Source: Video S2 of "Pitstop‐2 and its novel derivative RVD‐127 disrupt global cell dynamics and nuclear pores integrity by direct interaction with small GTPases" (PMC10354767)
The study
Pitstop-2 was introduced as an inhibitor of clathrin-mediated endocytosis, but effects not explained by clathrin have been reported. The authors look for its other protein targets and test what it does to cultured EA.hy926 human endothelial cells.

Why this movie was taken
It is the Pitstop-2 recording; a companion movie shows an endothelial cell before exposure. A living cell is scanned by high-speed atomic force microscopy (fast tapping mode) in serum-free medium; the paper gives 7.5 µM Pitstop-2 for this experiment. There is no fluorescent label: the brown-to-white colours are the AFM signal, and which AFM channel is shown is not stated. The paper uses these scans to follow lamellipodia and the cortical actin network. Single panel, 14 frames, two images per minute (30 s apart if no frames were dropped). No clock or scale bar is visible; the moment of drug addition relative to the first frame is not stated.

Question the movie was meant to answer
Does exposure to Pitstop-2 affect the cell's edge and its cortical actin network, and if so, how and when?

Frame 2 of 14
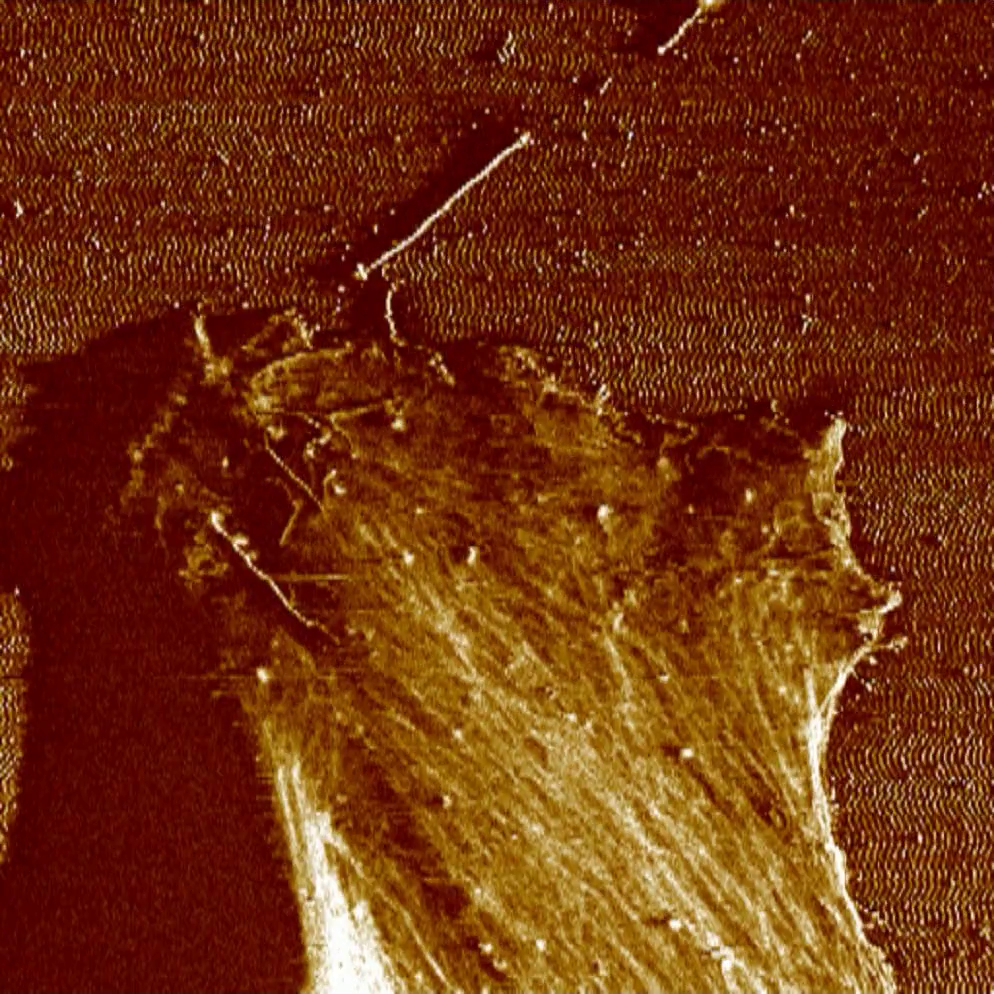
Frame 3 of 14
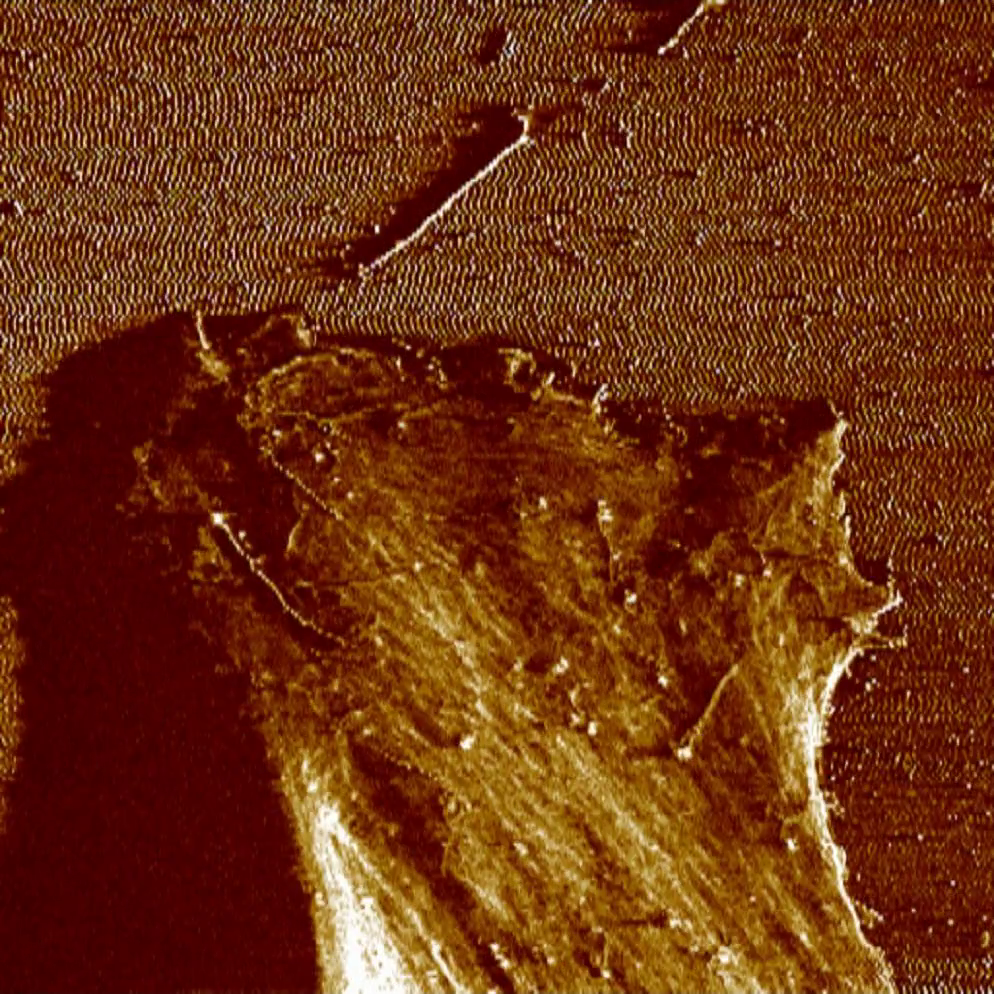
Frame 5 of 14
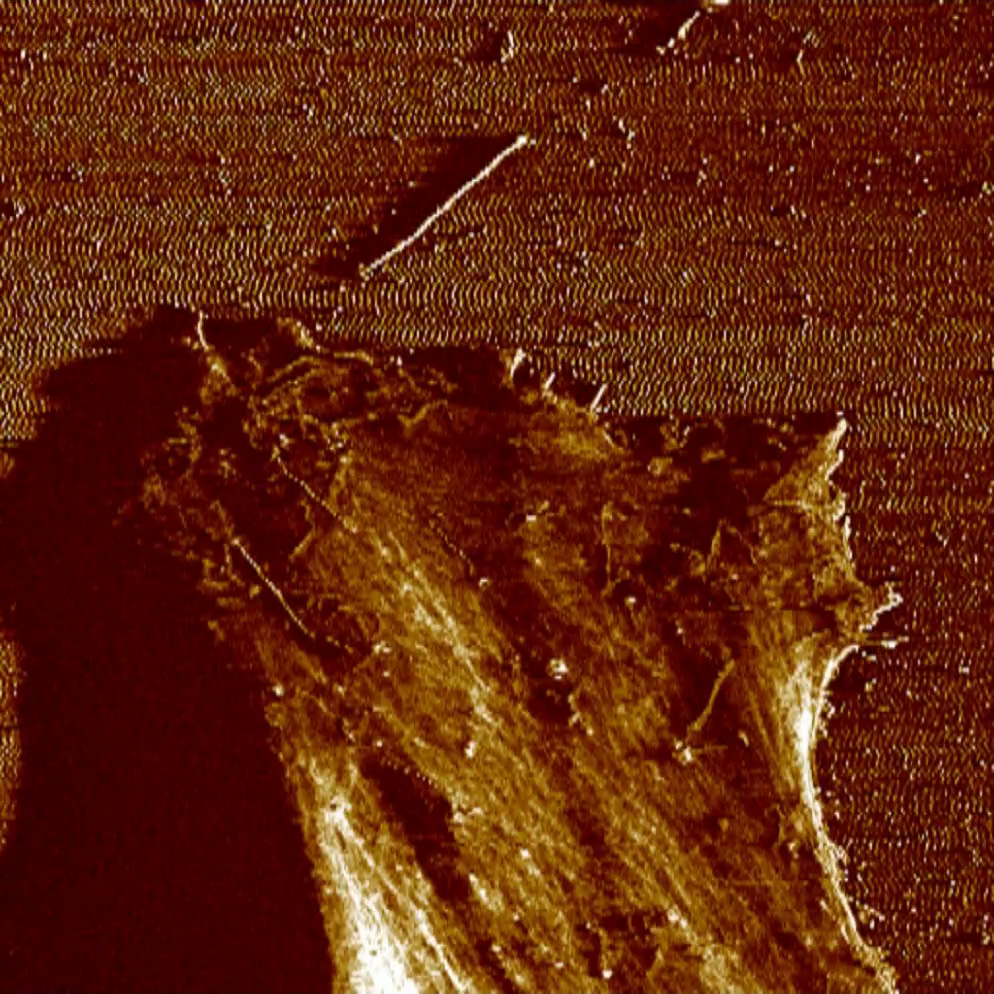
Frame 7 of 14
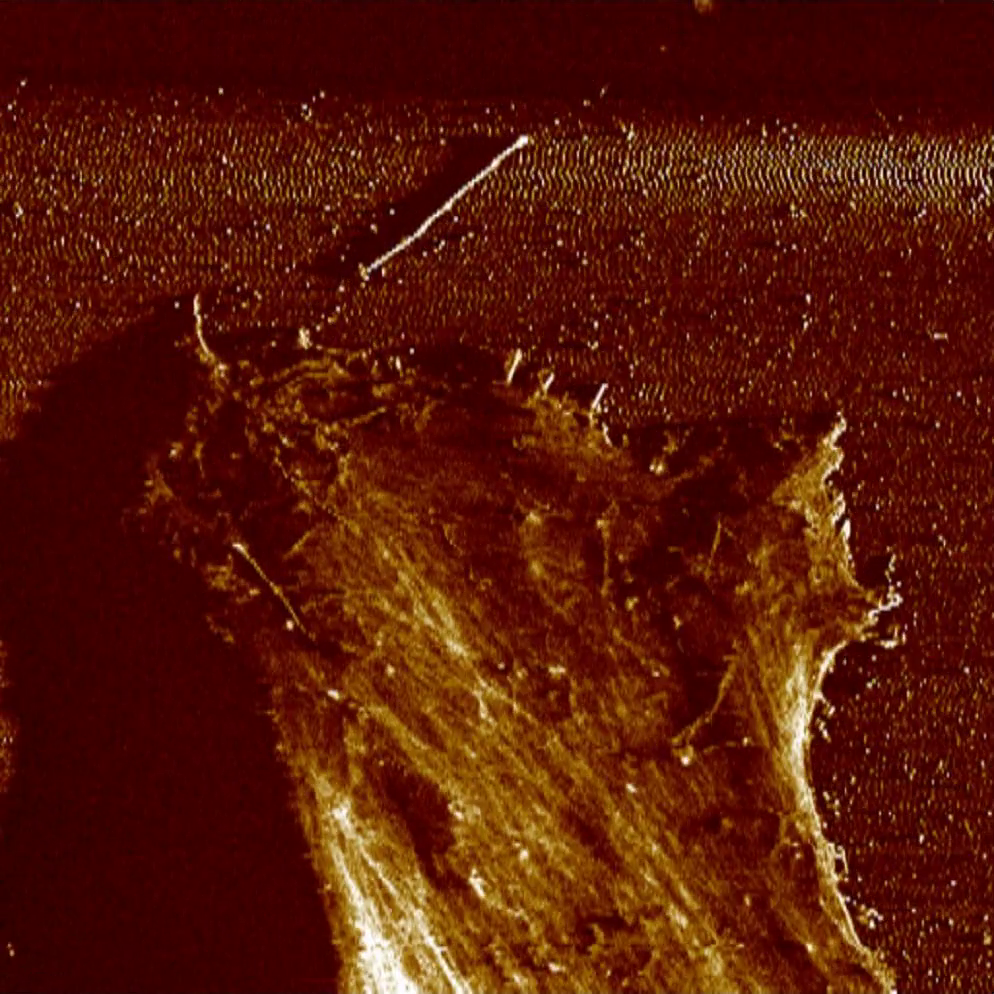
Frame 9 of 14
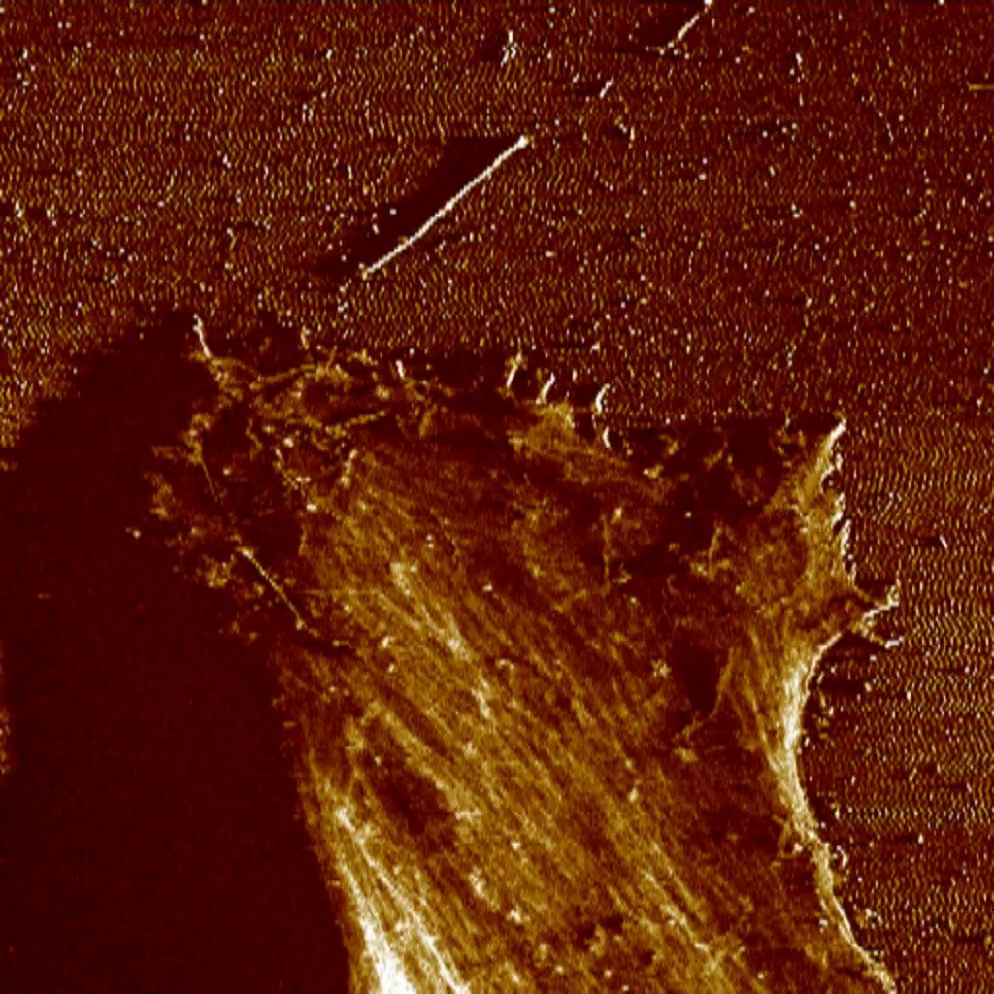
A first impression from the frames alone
The cortex splits into two contracting domains, with a single strand left bridging the gap. Seen: in frame 1 the bundles form one continuous fan running from the body into the far flank. A dark patch appears near the far front corner in frame 2 and widens over frames 3-7 into a gap between the body bundles and the far cable. From frame 3 a thread with a dot at its body-side end crosses this gap toward the cable. The dot stays nearly fixed through about frame 9 or 10 while the cable bows inward, and by frame 11 the thread has become a faint arch. Inference: the network may fail first along a weak seam between differently oriented bundle systems, which then contract apart and leave a ligament. That would be mechanical tearing as well as uniform disassembly. A membrane crease or poor tip contact in a dip could look similar. The earlier notes mention the thread and the near-side wedge but not this split.

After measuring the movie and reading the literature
Dark cortex gap fades open, no tearing seen
In the one cell filmed by AFM under Pitstop-2, a dark gap does appear between the central bundles and the edge cable, but its two sides never measurably move apart while it grows, so it looks like local fading of the surface signal and not two contracting halves tearing apart.

The tests that could separate true cortex loss from poor tip contact, trace/retrace height and a live actin label, cannot be run on this movie. The test that tearing requires, divergence across the gap, was run and came out against tearing. Everything here is 1 cell in 1 recording.

Before the drug the cell's bundles fan without a break into the far flank, and the strip in question never reaches the no-signal floor in 15 of 15 frames. Under Pitstop-2 a dark strip opens between frames 2 and 3 and grows to frame 7. A dot, present by frame 2, stays within about 8 px; a thread from it toward the fan appears in frame 3 and fades by frame 11, while the edge cable bows inward by about 40 px over frames 1-11. These structures are real.

Their cause is not as proposed. Domains contracting apart should separate. Over frames 2-10 the fan and the body cortex approach by 9-17 px in total; none of the 8 steps opens by more than about 1 px, and the one that does, 6-7, vanishes with smaller patches. The tracker recovers imposed openings of 2, 4 and 8 px. A later step, 11-12, does open by 8-10 px as the cable relaxes, when the image is fading; it comes after the gap has formed. A tear finished within frames 1-3 stays possible but unsupported.

So the strip darkens in place. I had thought its cable-side border moved outward against the fan; four bands show this only in part, and low down the border moves inward. What darkens is unresolved. The gap sits at the grey level of ground taken to be off contact, on the side where the scan shades, and a healthy wedge in the pre-drug movie does the same. In Figure 3d the one Pitstop-2 cell shown keeps a filled cortex beside its concave cables. Against pure artefact, the strip is absent before the drug and other patches appear with it.

Bowing is not evidence for drug-driven contraction: concave flanks appear in the Pitstop-2 and also the DMSO DIC movie (by eye), and arc shape reflects a balance of tensions.

The source paper already reports cortical dismantling and softening, and prints frame 7, gap included, unremarked. Its time labels conflict with 30 s per frame, so I give no rates. What is left is an undescribed order of fading in one cell: low interest.

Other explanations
1. Tearing between two contracting domains, about 7%. For: gap, thread, bowing, two bundle directions. Against: no opening above about 1 px in 8 of 8 steps of frames 2-10; body side does not recoil; dot is not pulled; thread lies oblique to earlier bundles and is absent in frame 2. A tear faster than 30 s at frames 1-3 is not excluded: those steps also show convergence, but matches are poor and patch-size dependent (step 1-2: -9.5 or -17 px).
2. Purely instrumental patch, cortex intact, about 18%. For: floor signal, shadow side, drifting contrast, filled cortex in Figure 3d. Against: absent in 15 of 15 pre-drug frames.
3. Crease or buckle made by the approaching cable, about 5%. For: net convergence; thread bent in frames 7-10. Against: the gap grows fast over frames 3-6, when relative motion is 0 to -2 px per step.
4. Thread as membrane fold, retraction-type remnant or actin strand: cannot tell. A load-bearing role is untested.

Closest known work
Nearest: PMC10354767 (source; passages and Figs 3, 4 opened): same cell and drug, cortical dismantling and softening; the gap is printed in Fig 3a. Left as new: only the undescribed spatial order, in 1 cell, with cause unknown.
PMC5396045 (passages opened): astrocyte AFM topography matches STED actin; cytochalasin D reduces topographic organisation and stiffness. Same: actin loss removes AFM fibre texture. Differs: end-point, other drug, no gap.
PMC6405992 (passages opened): mast-cell cortex clears asymmetrically as a front. Same: uneven clearing. Differs: antigen trigger, fluorescence at the basal membrane.
PMC8391736 (passages opened): concave arcs set by line tension over surface tension. Same: bowed edge cable. Differs: U2OS on patterns.
PMC7877910, PMC5673306: search listing only, not tests.

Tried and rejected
Stage drift as cause. Opening along three axis tilts with bootstrap intervals, then with smaller patches away from the gap and imposed openings of 2, 4, 8 px: no tearing. My own earlier claim that the cable-side border advances outward was re-tested in four bands and three thresholds and is dropped as general. Arcs as a drug effect: also seen with DMSO, so dropped. Tracking after frame 11, automatic cable position in control frames 1-9, and a thread-slack measure were unreliable and are not used as evidence. Control dark-patch script failed on image size and was redone.

